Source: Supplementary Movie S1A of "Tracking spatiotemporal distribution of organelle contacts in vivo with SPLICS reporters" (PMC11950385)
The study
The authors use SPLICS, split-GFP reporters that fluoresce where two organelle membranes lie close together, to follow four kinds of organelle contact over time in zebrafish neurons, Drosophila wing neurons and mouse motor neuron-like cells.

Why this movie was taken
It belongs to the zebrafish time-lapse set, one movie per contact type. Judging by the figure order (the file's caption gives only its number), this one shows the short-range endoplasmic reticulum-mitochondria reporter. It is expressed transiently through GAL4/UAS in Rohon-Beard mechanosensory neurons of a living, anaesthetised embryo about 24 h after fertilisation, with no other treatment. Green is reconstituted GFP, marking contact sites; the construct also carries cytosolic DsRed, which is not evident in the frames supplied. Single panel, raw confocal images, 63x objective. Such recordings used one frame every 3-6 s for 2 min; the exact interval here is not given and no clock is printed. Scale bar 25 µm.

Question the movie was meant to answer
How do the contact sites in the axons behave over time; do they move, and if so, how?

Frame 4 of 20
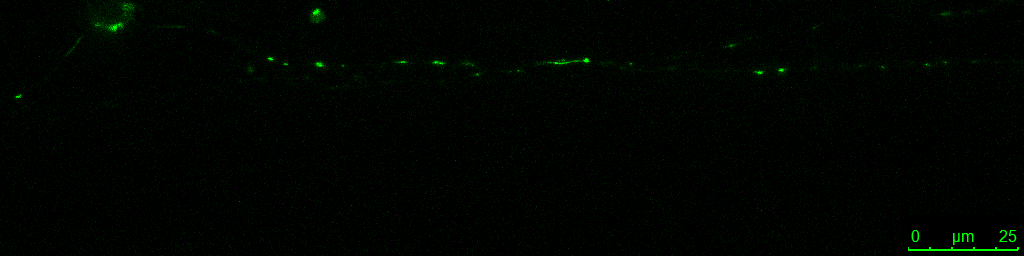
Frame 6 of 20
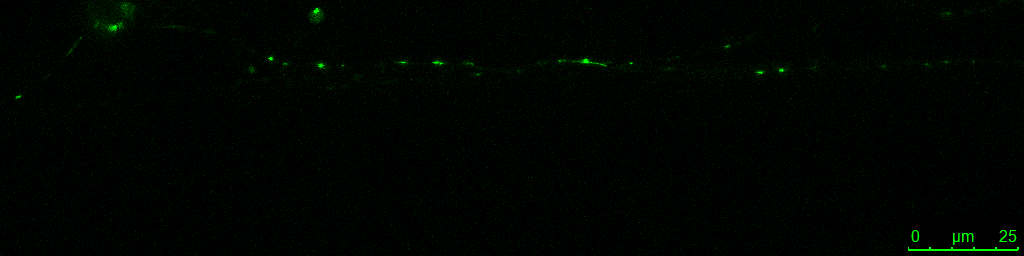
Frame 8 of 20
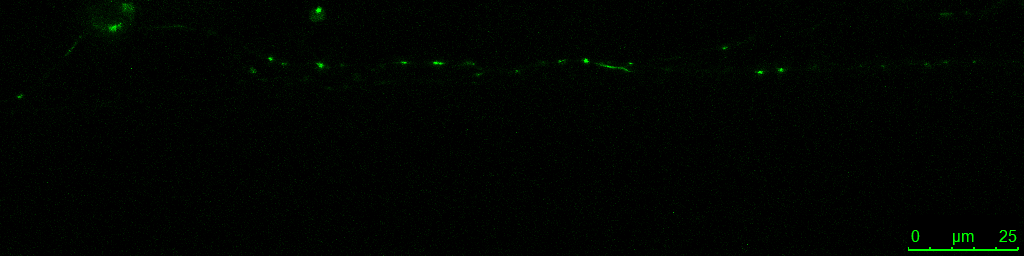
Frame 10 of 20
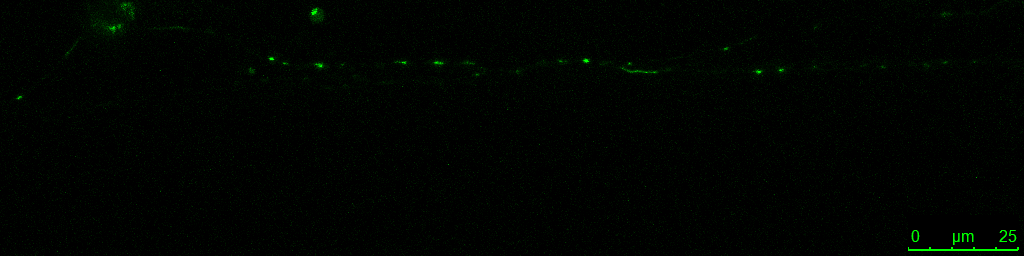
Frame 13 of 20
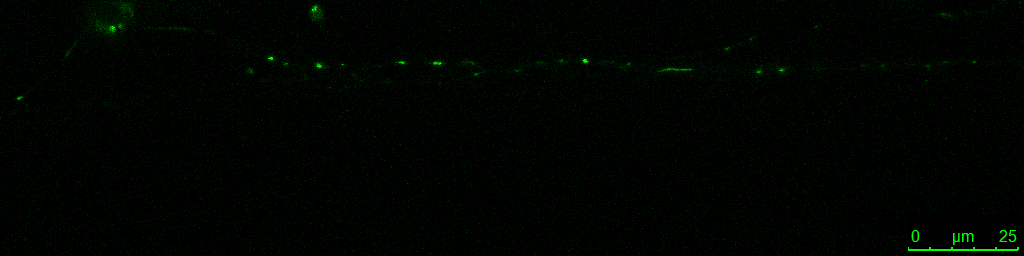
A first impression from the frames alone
An ER-mitochondria contact about 8 µm long travels about 48 µm as one unit and survives braking, restarting and curved stretches. Frames: front and rear advance together, and after the first few steps the length stays near 8 µm. GFP runs along most of the object, so this is not a point tether. Inference: a long mitochondrion is hauled by motors with extensive ER apposition. Either an ER tubule co-migrates, or reporter complexes slide through a stationary ER. The background does not predict such a long apposition moving persistently. Very stable reassembled GFP could hold the membranes together artificially.

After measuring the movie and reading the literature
Long ER-mitochondria contact travels whole along an axon
In one living fish nerve bundle, one glowing strip about 7 µm long that reports contact between mitochondrion and endoplasmic reticulum travels about 46 µm at near-constant length; the paper itself shows this moving streak in its Figure 2A.

What moves here cannot be identified: the movie carries no mitochondrial or ER marker, and no reversible reporter or bleaching test exists. What follows is one streak, in one movie.

In a zebrafish touch-neuron bundle, green marks places where endoplasmic reticulum (ER) and mitochondrion lie close together. Of 15 signal objects segmented at the start, 14 are 1.1-3.9 µm long; one is a streak of 7-8 µm that travels. A small spot on a side branch also creeps.

The first reader's description largely holds. The streak's midpoint covers 46-47 µm. In the 11 frames where its ends are clear of other spots it is 7.4 +/- 0.45 µm long without trend, and front and rear steps agree (r=0.79, permutation p=0.003; r=0.91 by a second method). No gap appears in 11 of 11 frames, although a synthetic 0.7 µm gap would have shown. Its signal stays flat over those frames and had dropped about as static spots did.

Some measurements went against this. Across all 20 frames the ends show no useful correlation (r=0.01 and 0.40), because edge-finding fails beside static spots. The good window was picked afterwards and covers 27 of the 46 µm; elsewhere unity is judged by eye. Internal texture was uninformative, and a faint trail in one stretch is not excluded. It slows and recovers without stopping mid-run.

A long motor-driven mitochondrion is the likeliest carrier (0.75, inferred). Its pace, 0.45-0.9 µm/s at 3-6 s per frame, brackets mitochondrial runs of 0.56-0.57 µm/s in zebrafish sensory axons. Moving mitochondria there are described as small, so this would be a long one. Whether ER travels too, or contact complexes slide through stationary ER, is untested. Split GFP separates poorly and in yeast can extend contacts, so the reporter may help maintain the apposition.

Nothing similar travels in the 5 other movies opened, but none is this reporter in zebrafish; fly and mouse-cell ER-mitochondria signals are largely static.

The paper already shows the event. Figure 2A plots this streak as a broad slanted band with arrows, and the discussion names long-range directed transport of ER-mitochondria contacts in zebrafish. In cultured human neurons, mitochondria artificially tied to ER also travel, tight ones more slowly. What is left is a measured length and coupled ends, for one object. The finding is real, already published, and mechanistically open.

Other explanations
1. Wave of contacts forming in front and dissolving behind (0.05): against, constant length, coupled ends, flat signal, poorly reversible reporter.
2. Reporter-made tethering (0.5 as a contributor, compatible with the best explanation): for; against, 14 of 15 objects here stay short. Not separable here.
3. Train of several short mitochondria (0.08): against, no gap in 11 of 11 frames though a 0.7 µm gap would show; gaps below the optical limit are not excluded.
4. GFP on a non-mitochondrial carrier (0.10): the authors raise motor-driven cargo for the ER-plasma membrane reporter; no marker excludes it.
5. Drift, repeated frames, focus (<0.01): static puncta stay put.
The remainder of the probability is undecided; rival 2 overlaps the main explanation.

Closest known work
Nearest: PMC11950385 (source, opened) plots this very object and calls such motion long-range directed transport. Left as new: only the measured length, end coupling and continuity of one object.
Nearest independent: PMC11848173 (opened): mitochondria tied to ER by artificial stabilisers move in axons of cultured human neurons, tight ones about two-fold slower; that is imposed tethering, no zebrafish.
PMC7699637 (opened): same reporter and neurons, kymographs, 'dynamic nature'; passages read give no extended traveller; its figure not viewed.
PMC5988678 (opened): original SPLICS, contacts in RB axons, poor reversibility.
PMC5906596 (opened): split GFP extends or creates contacts in yeast, tubular in about 10% of cells; no transport.
PMC4007408 (opened): zebrafish sensory-axon mitochondria, 0.56-0.57 µm/s; no ER marker.
PMC6579510 (opened): RB mitochondria pause and mostly persist in direction; moving ones small; no ER marker.
PMC7478960 (abstract only): KIF5B-driven mitochondrial tubulation at ER contacts; different geometry.

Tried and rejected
First crops missed the axon row; repeated in a check. Threshold edges over all frames (length 4.3-8.4 µm, r=0.40) and box fits over all frames (r=0.01) fail where the streak meets static puncta; only frames 8-18 are used, a choice made afterwards and checked with permutation, leave-one-out and a second edge method. Internal texture failed its reversed control. An earlier draft said the streak's signal fell from about 400 to 370 between frames 8-10 and 15-17; the values are in fact about 364 in both, and the trend is flat. The 8.4 µm segmented length in the frame 10-12 mean is blurred by motion and not used. Searches for native contacts co-transported in axons gave only the stabiliser study as a close match.

